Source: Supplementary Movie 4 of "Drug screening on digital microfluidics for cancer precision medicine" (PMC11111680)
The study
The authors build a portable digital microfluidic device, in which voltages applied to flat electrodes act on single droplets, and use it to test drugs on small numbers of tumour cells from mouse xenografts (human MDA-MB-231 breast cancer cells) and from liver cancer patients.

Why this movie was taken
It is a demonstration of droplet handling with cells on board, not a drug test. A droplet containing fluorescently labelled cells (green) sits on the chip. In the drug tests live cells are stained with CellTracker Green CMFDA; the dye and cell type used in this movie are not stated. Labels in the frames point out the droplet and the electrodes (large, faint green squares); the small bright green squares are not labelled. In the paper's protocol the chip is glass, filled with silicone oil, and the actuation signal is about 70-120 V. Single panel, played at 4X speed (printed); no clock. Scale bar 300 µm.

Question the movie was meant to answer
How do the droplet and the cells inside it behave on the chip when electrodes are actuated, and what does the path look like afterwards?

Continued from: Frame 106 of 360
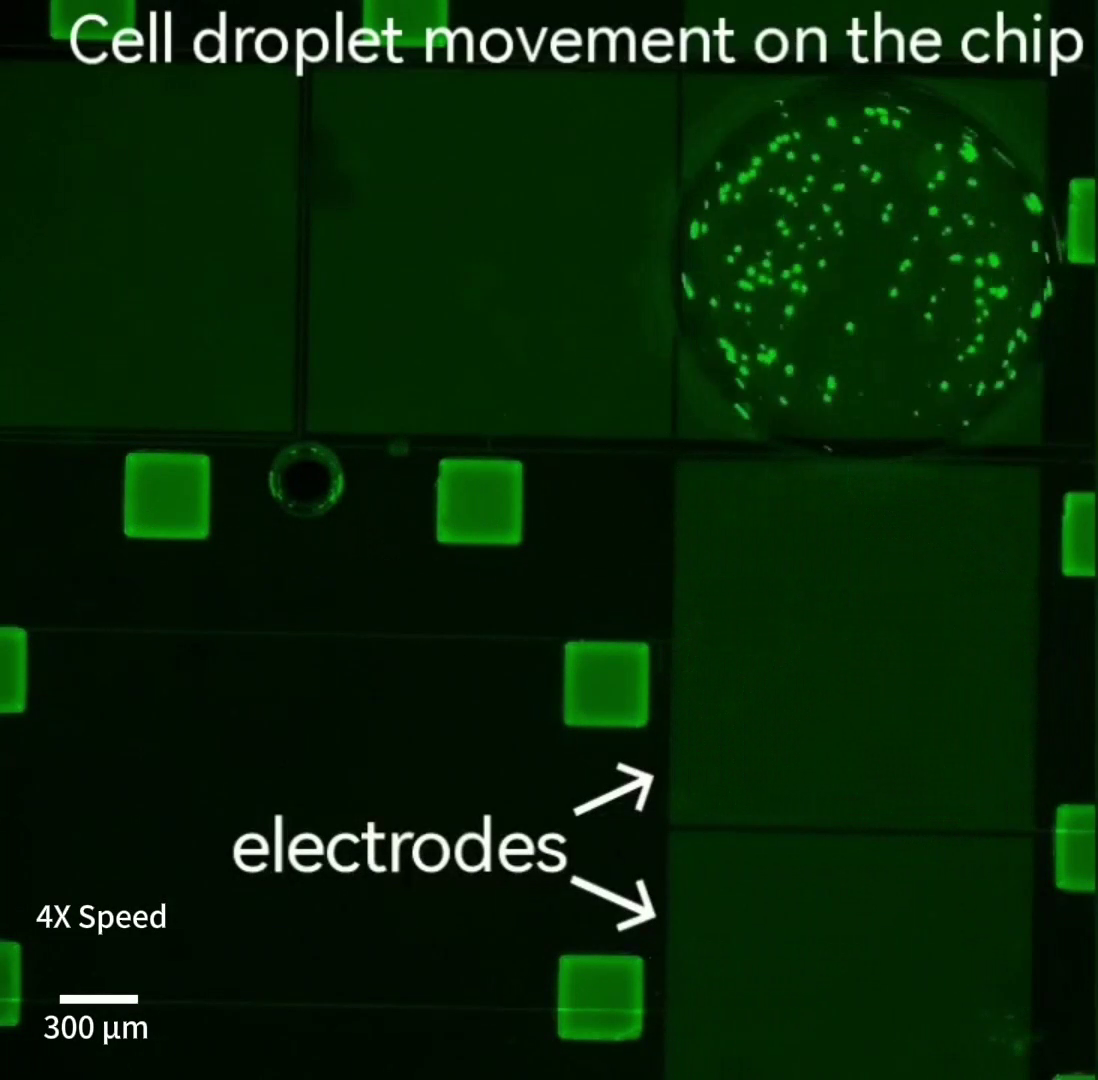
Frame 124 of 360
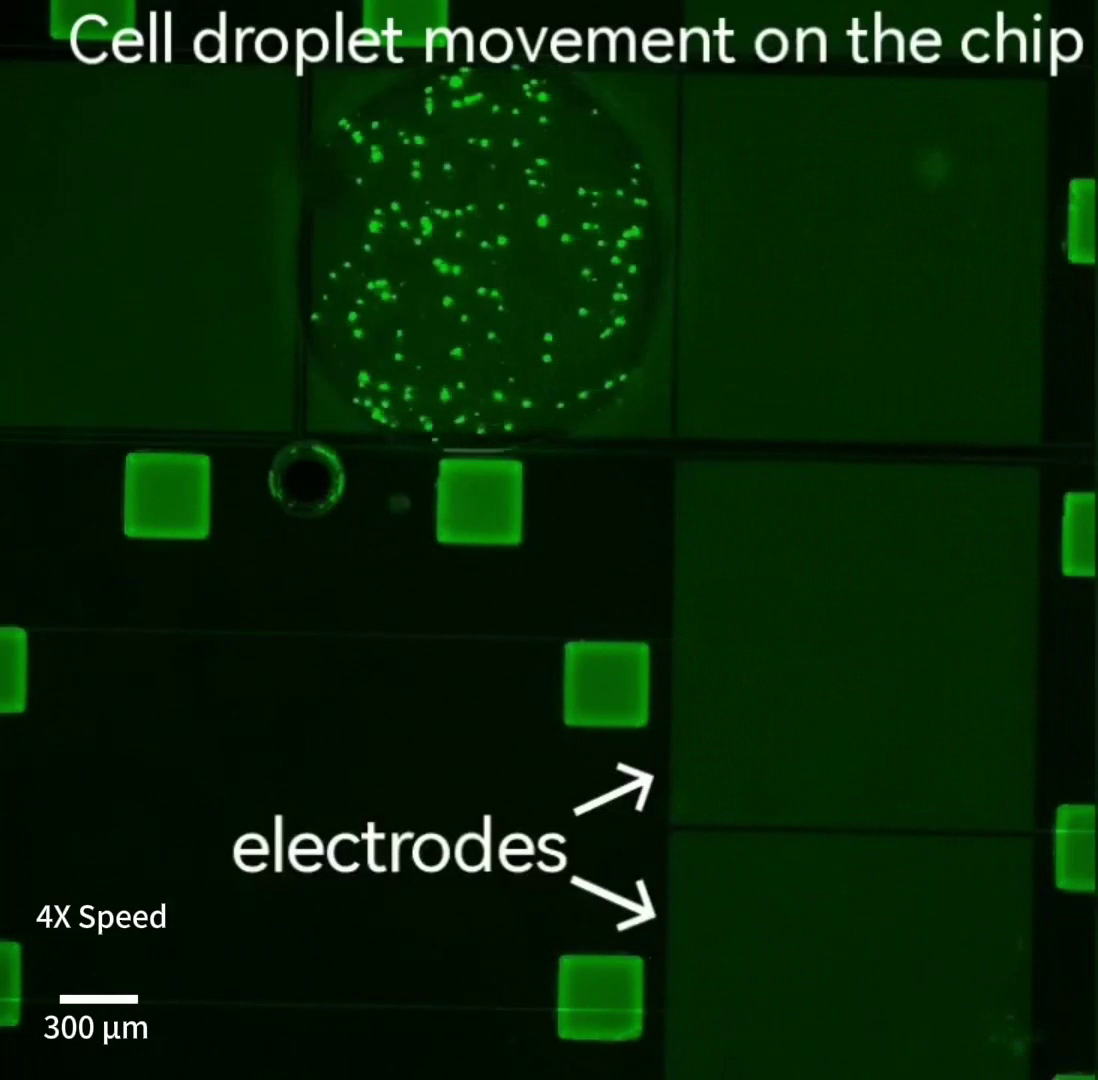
The droplet turns the corner, leaving the column and carrying its cells along the row onto the neighbouring electrode, probably because that electrode was actuated. Before the step, the suspension is only nearly at rest. Cells near the rim slide along it by about 20 µm, some by 45 µm, and the short dashes shift with them, while inner cells move by about 10 µm or less. This supports my reading that flow at the rim outlasts flow in the interior, probably as interfacial tension finishes rounding the droplet.

On arrival, many cells are streaked roughly along the direction of travel, longest near the leading flanks, then shorten to spots as the motion dies away. Cells are redistributed again, with more in the middle and others along the trailing rim. A small particle outside the droplet is displaced away from its new position, probably pushed by the surrounding oil.

Faint dots on the vacated electrode disappear, as expected for old positions recorded in the same picture. One hazy patch remains, at the place noted after the first step, but no distinct cells, so this step also shows no appreciable adhesion.

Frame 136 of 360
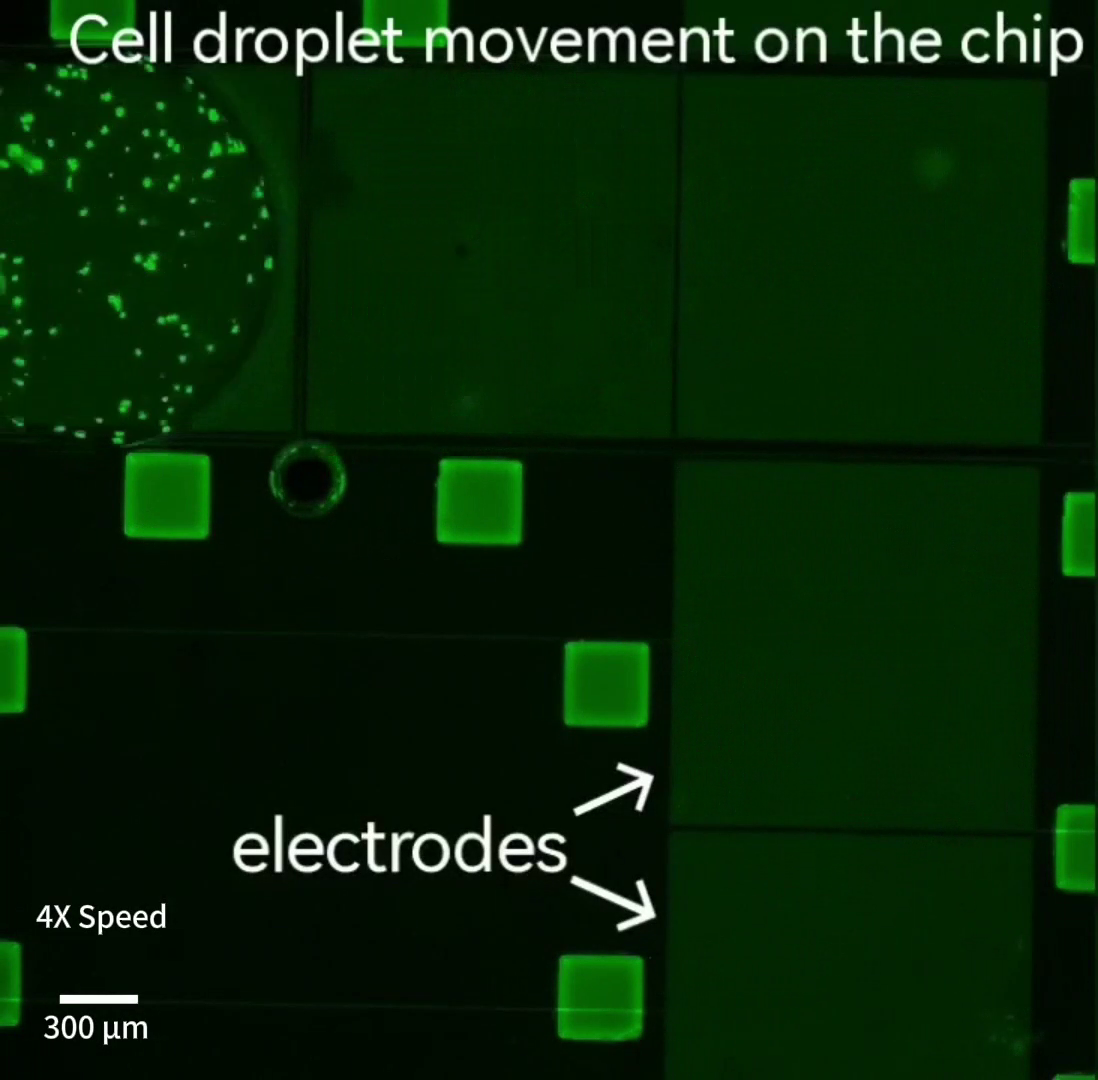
The droplet takes a second step along the row, carrying its cells onto the next electrode, where part of it lies outside the view. After a brief rest with the cells fixed in place, the suspension appears there spread toward the electrode's edges and corners, with many cells drawn out along the direction of travel. The crossing is again hidden by a blend of old and new positions, so those streaks may partly be doubled images.

The rim then rounds up and pulls back from the electrode's trailing edge and corners, probably as interfacial tension takes over from the electrical pull. Two small central cell groups hardly shift while edge cells move inward, so the recoil mainly stirs the periphery.

The vacated electrode keeps no distinct cells, again arguing against appreciable adhesion. A faint haze now lies there, while the small particle outside the droplet has gone; returning oil may have drawn it in, but the match is uncertain.

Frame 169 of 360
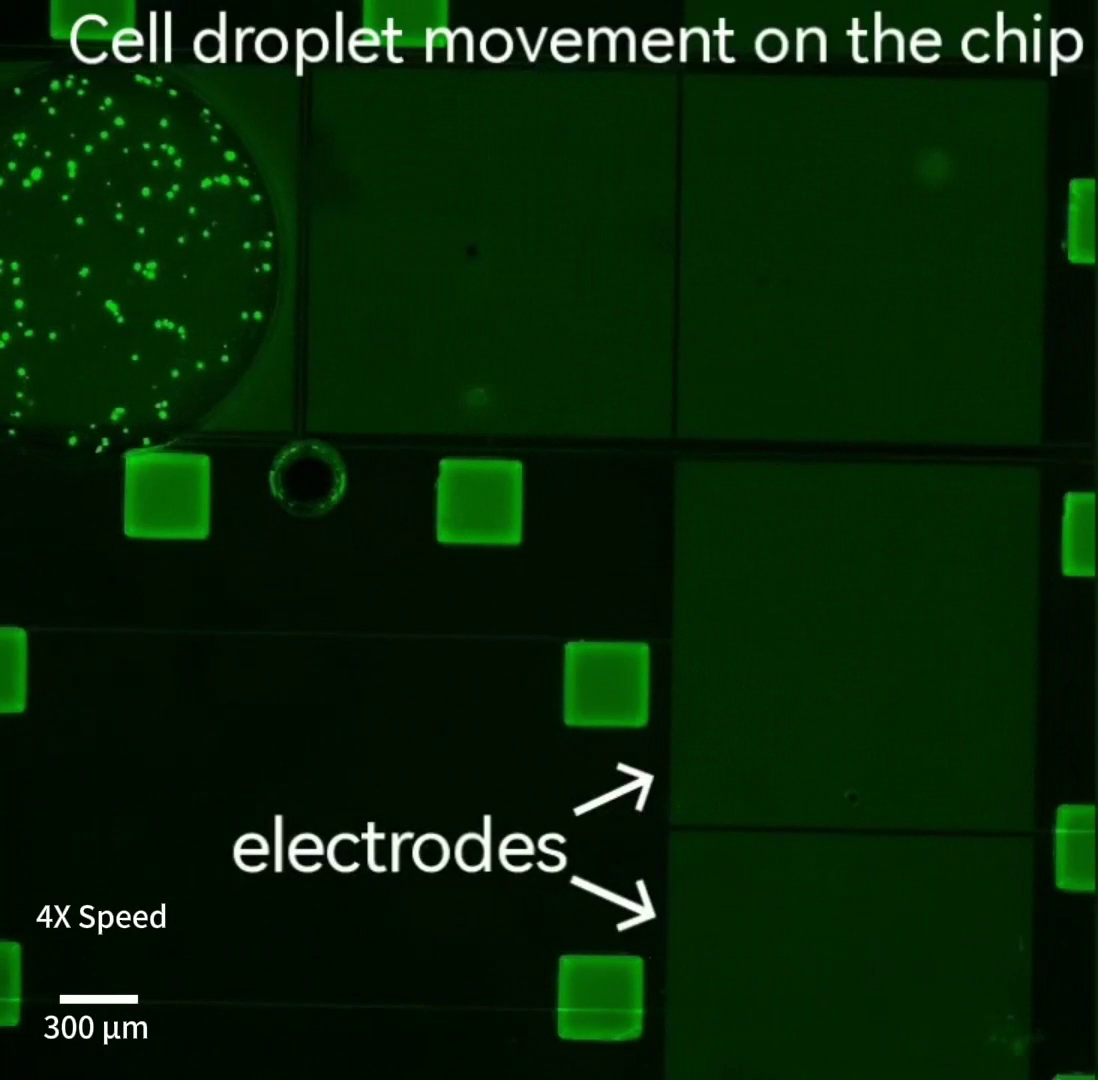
The droplet stays on its electrode and finishes rounding up in a second, smaller relaxation, after which the suspension rests. The first streaks shorten to spots, and cells near the rim creep by about 10 µm every six frames. Then the rim shifts again, moving peripheral cells by about 45 µm, some by 90 µm: cells on the flank at the electrode's outer edge move inward, those on the opposite flank end slightly beyond its edge, and the trailing rim bulges a little. This is probably interfacial tension completing the rounded shape once the electrical pull is gone. Central groups, including the trio of cells, move less than 25 µm, so the adjustment again rearranges mainly the periphery. Afterwards cells hold their positions.

On the vacated electrode, a haze drifts about 35 µm away from the droplet, mostly before the second relaxation, and a small dark speck ends about 50 µm farther away around the time of it. Oil displaced by the droplet probably pushed them, so this haze is more likely loose material in the oil than adherent cells. The haze on the corner electrode does not shift, so its origin stays open.

No distinct cells remain on the path in view. On the middle electrode of the column, empty since the droplet left, a small dark body with a bright edge becomes visible and widens to about 30 µm, perhaps a gas bubble starting to grow.

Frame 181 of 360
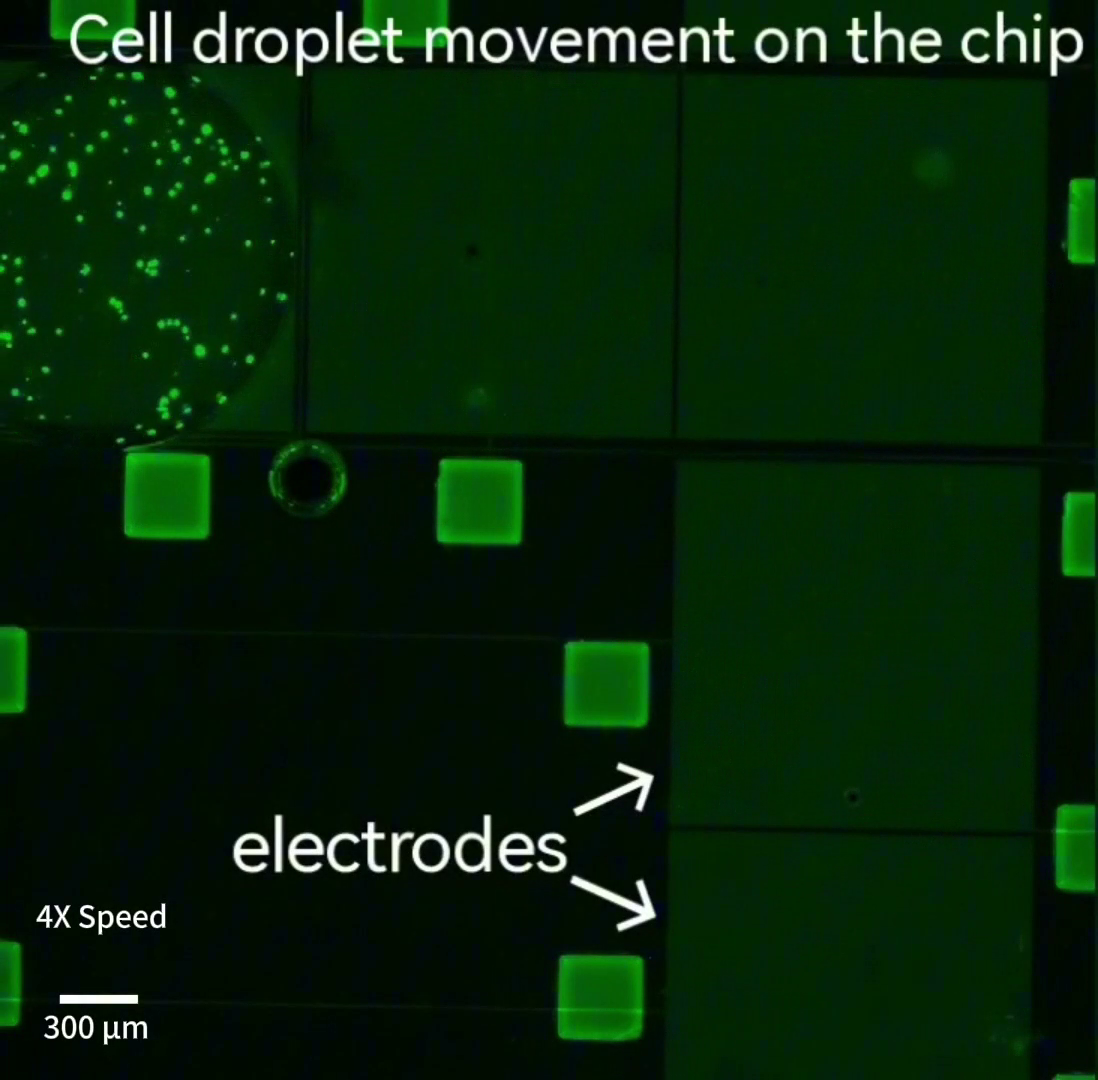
The droplet has not left its electrode, but it shifts once more, carrying its outer cells with it, so my note that it had finished rounding up was premature. After a short rest, the rim moves roughly 50 µm toward the vacated electrode, almost to the gap, while the flank that overhung the electrode's edge draws back. Cells near these rims move with them, but the central trio and the curved chain barely move, so shearing again is mainly peripheral. The streaks are probably partly blended positions; they resolve to spots once motion stops.

Drawing back the overhang while spreading toward the gap could mean the occupied electrode was briefly re-energised, or that the droplet was still settling. Part of it lies out of view, so I cannot choose.

The haze and dark speck on the vacated electrode do not follow this bulge, which weakens my claim that displaced oil pushed them earlier. No distinct cells appear there.

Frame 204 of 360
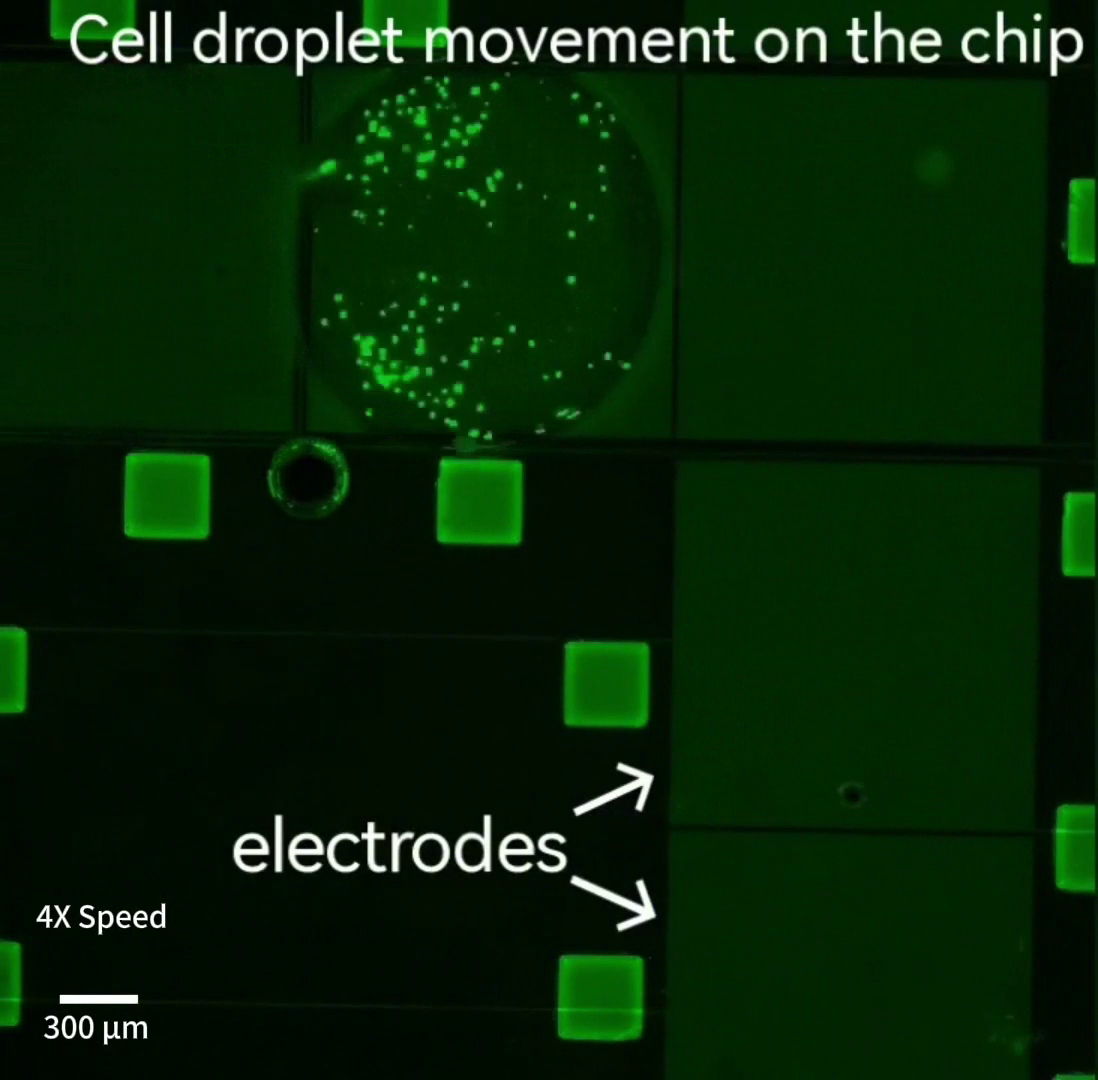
The droplet reverses along the row, carrying its cells back onto the middle electrode, probably because that electrode was actuated. Before the step the suspension rests; the crossing is hidden by overlapping positions, so the lengthwise streaks may be partly doubled cells. The droplet then pauses with its trailing rim overhanging the gap and its cells fixed in place. Next, cells near the rim appear a second time in displaced positions while central ones do not, and finally the droplet sits less than 100 µm farther forward, within the electrode.

That small shift comes with a large rearrangement: cells now crowd two trailing flanks, leaving the middle and leading side sparse. Because motion started at the periphery, a brief spread and recoil while the electrode was energised is the likeliest cause, perhaps with paired return flows; its course is not resolved.

A bright tail with probable cells bridges the gap at the trailing rim, the first hint of snagging; whether they stay must be seen later. The visible part of the vacated electrode holds no distinct cells. A hazy patch now sits just outside one flank, near the old haze, again favouring loose material. On the empty column electrode the dark, ringed body widens from about 36 to 64 µm in place, so it is probably a growing bubble rather than something the cells left behind.

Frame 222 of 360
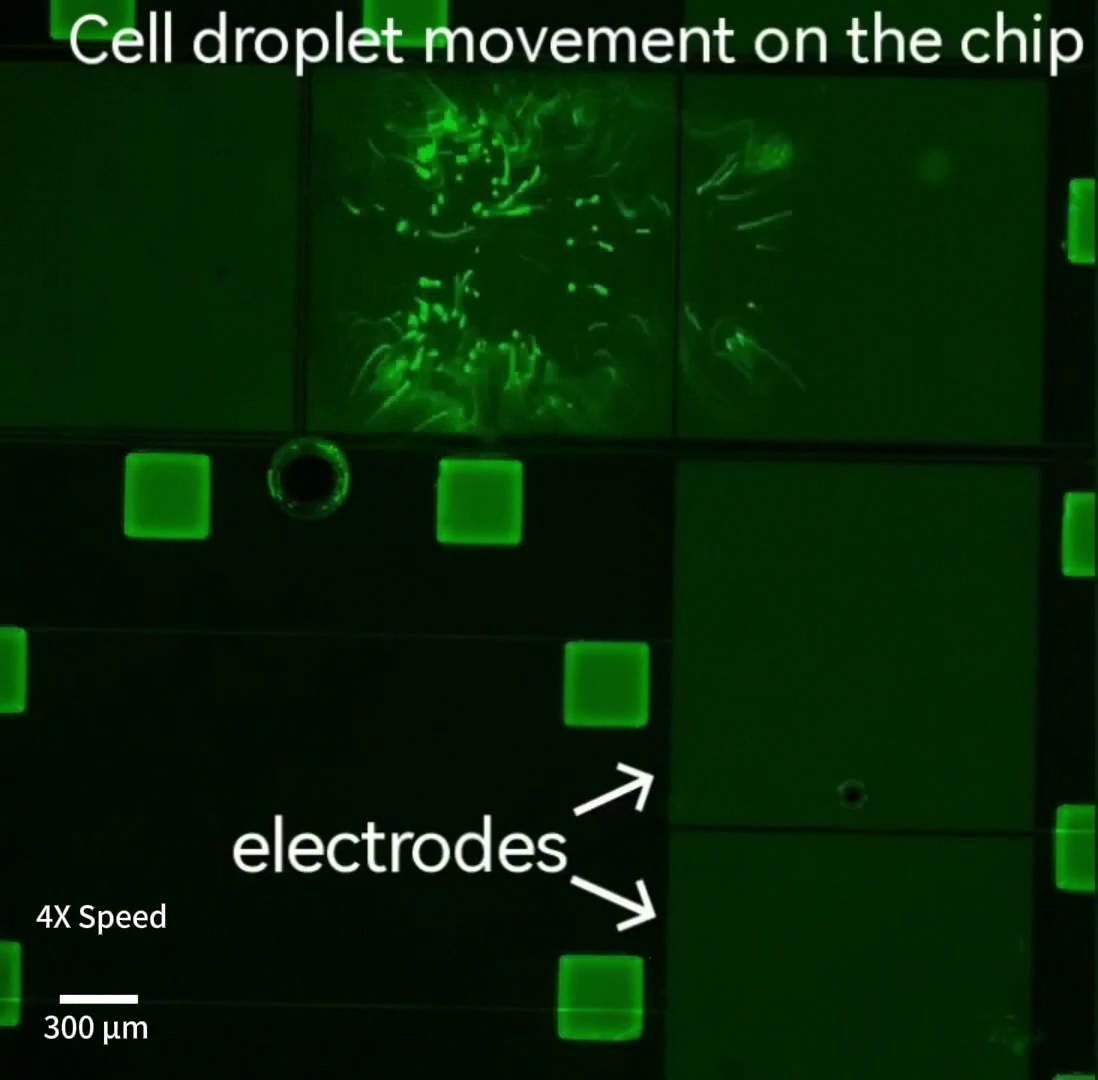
The droplet is spreading out and starting to take its cells back along the row to the corner electrode, probably because that electrode is being actuated. The suspension first rests with its cells fixed in place. Curved trails then appear over unmoved cells, as flow begins while the picture is still being recorded. Finally the round rim is lost: cells fan toward the middle electrode's corners, with hooked trails in both dense flanks, and others are drawn across the gap in long streaks. Spreading before crossing fits the occupied electrode being energised first, as in the earlier step up the column, and the hooked trails suggest recirculation on both flanks.

The few cells on the corner electrode probably came from the sparse leading side, while the two dense trailing flanks still lag behind. None lies more than about 450 µm beyond the gap, and a diffuse bright patch, probably many moving cells, sits near that limit. This looks like a droplet caught partly across. A few central cells appear as pairs, so positions from different moments share the picture and the outline itself is not certain.

The bright tail has left the trailing gap, with no distinct cells remaining there, so the suspected snag was temporary. The haze on the corner electrode stays put, unlike the moving cells.

